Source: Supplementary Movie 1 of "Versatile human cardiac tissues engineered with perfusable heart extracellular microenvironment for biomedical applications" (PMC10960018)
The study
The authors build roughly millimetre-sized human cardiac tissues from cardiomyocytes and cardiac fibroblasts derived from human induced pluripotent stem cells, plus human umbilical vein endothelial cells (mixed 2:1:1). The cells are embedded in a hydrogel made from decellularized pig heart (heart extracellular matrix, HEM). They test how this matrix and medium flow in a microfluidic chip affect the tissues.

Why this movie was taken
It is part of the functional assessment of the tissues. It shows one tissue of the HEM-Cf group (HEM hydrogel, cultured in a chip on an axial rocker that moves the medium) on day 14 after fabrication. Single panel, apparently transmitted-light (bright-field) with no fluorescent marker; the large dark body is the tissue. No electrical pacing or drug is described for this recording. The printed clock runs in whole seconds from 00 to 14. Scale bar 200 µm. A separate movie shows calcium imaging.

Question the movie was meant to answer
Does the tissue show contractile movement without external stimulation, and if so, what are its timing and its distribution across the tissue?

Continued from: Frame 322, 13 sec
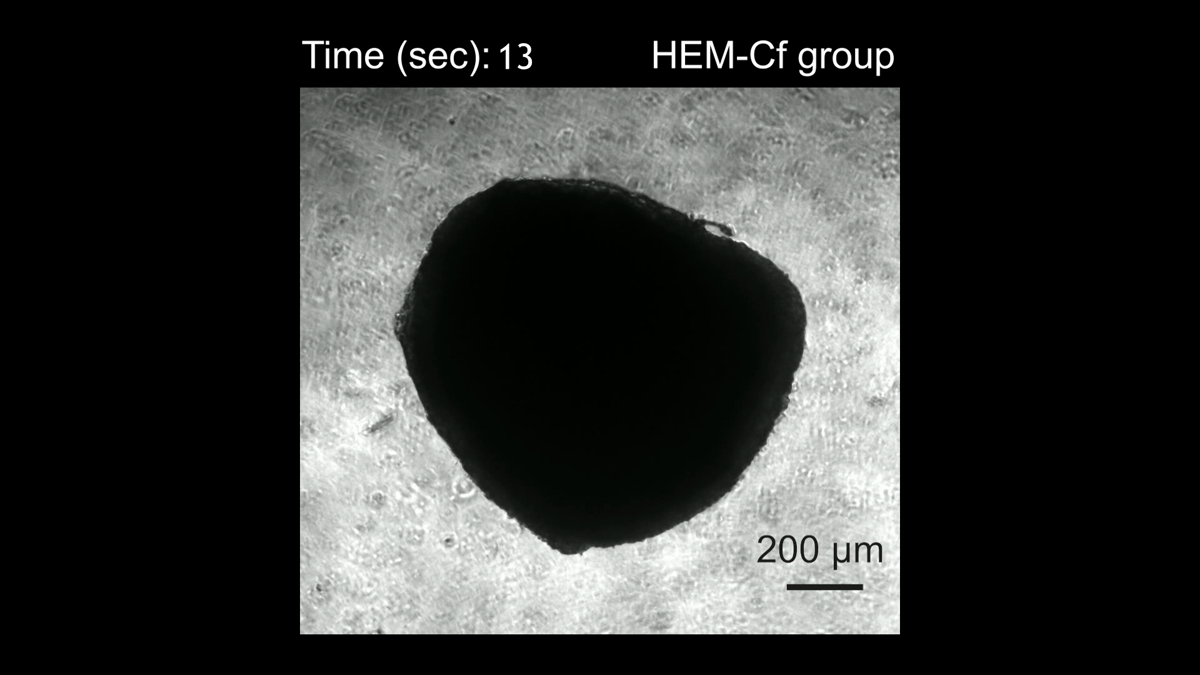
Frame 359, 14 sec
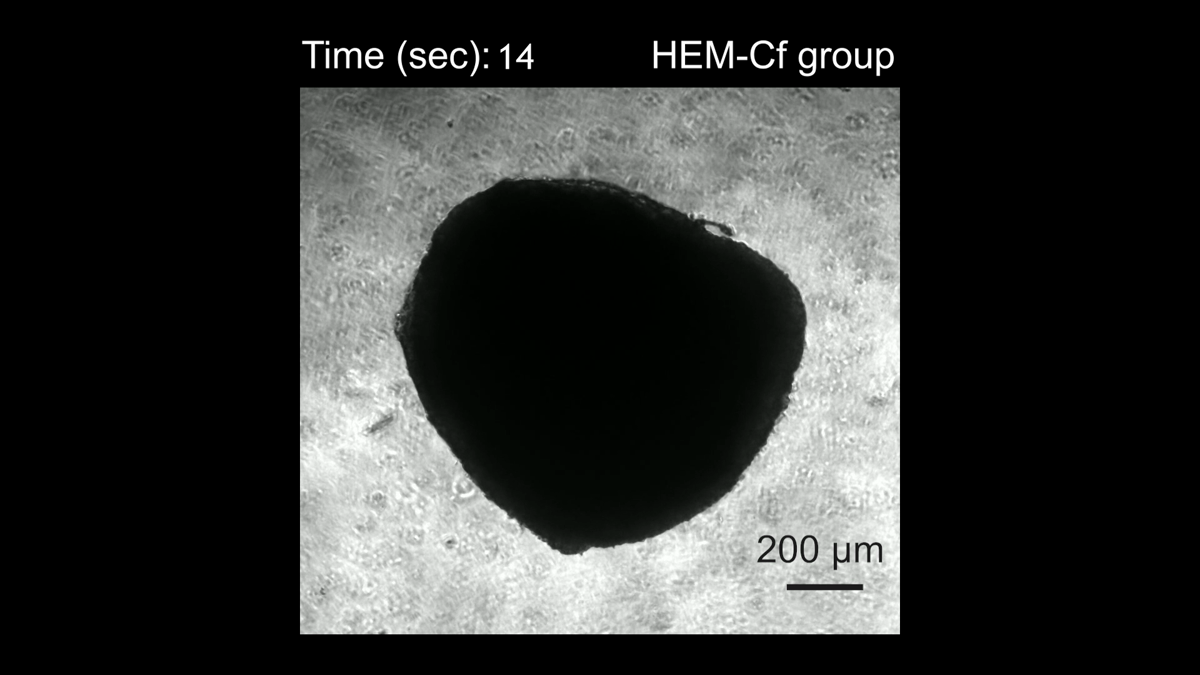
The tissue completes one more beat with no visible change in its working state. The flank opposite the rough margin first eases inward by roughly 5 µm, as part of the whole tissue's slow sideways return. The lower tip then pushes out by about 14 µm in little more than 0.1 s, that flank moves outward, and both flanks again recover later than the tip. After about 0.8 s both tip and flank lie close to where they began.

The unchanging order suggests that one dominant pacemaker region drives the tissue. In cardiac tissue generally, the fastest focus captures its neighbours through gap junctions before they fire themselves, whereas competing foci would tend to vary the rhythm or the pattern of deformation. Neither variation appears in the beats seen, although a second focus locked to the first would look the same. Fourteen seconds is also too short to test fatigue or slow changes in rate.

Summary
The cardiac tissue, about 1 mm across, beats as a mechanically connected body throughout the recording. In each beat the shoulder beside the rough-margined flank pulls inward by about 20 µm and the rough flank by about 13 µm, while the lower tip pushes outward by about 14 µm and the opposite flank by about 11 µm. Most of this is the whole tissue swinging toward the tip and opposite flank and turning by about 1°. On top of that it narrows between the flanks by about 8 µm and lengthens toward the tip by about 10 µm, each 1% or less. There are 19 inward movements in 15 s, one every 0.78 s on average (range 0.77–0.83 s, about 77 beats/min), without a pause or extra beat. The resting outline shifts by only 2–3 µm over the recording and does not shrink.

The probable mechanism is self-firing cardiomyocytes: gap junctions spread the impulse, calcium release makes sarcomeres shorten, and calcium removal lets them relax. Fibroblasts and heart matrix probably transmit the force and help restore the shape. Calcium, cell types and the opaque core are not visible here. In the separate calcium recording, of what looks like the same tissue, calcium rises across the visible tissue nearly together (within about one 0.05 s camera frame) at a similar rate. It rises about 40 ms before the tip pushes out, which supports reading the abrupt phase as contraction.

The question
The movie answers this partly. It clearly shows rhythmic, reversible movement with no pacing described, very probably spontaneous contraction. The clock-00 frames show the main displacement, those at 03, 11 and 14 s show the restored outline, and the kymograph shows regularity at one flank across the whole movie, at 75–80 beats/min. The kymograph enlarges the apparent reach because its line crosses a slanted edge.

Distribution is resolved only around the rim: the shoulder beside the rough flank moves most, then the lower tip and the two flanks, while the shoulder with the loop and the edge between rough flank and tip move least. Because swinging accounts for most of this, large movement does not mark the strongest contraction. Activation origin, contraction of the core, force and any benefit of matrix or flow remain unanswered.

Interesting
1. Both flanks, rough and opposite, recover about 0.12 s after the tip, in every beat. The sideways swing therefore returns more slowly than the push toward the tip. Viscous drag, elastic attachment, muscle arrangement or rocking could explain this; slow relaxation of one flank alone would not. I am confident in the lag but not its cause. Surface-strain mapping of a tissue held in different ways, with and without a contraction uncoupler, could separate these.

2. The rough flank pulls inward within about 0.2 s but takes about 0.5 s to return, first fast and then slowly. The calcium signal in the companion recording is similarly quick to rise and slow to fall, so slow calcium removal may contribute, along with damped recoil. I am confident in the asymmetry; the small steps in the kymograph are at least partly repeated frames and should not be read as biology. Faster imaging with calcium, before and after SERCA inhibition, would test the cause.

3. Two loose particles jog to and fro by about 8–10 µm with every beat while drifting 60–90 µm over the recording, leftward and downward above the tissue but rightward and downward below its rough flank. The lower one moves against the flank's pull and the upper one with the body, so the tissue probably stirs the medium, which may aid exchange. I am confident in the beat-locked jog, but the net drift could also be residual flow or convection. Tracer beads before and after stopping contraction would test it.

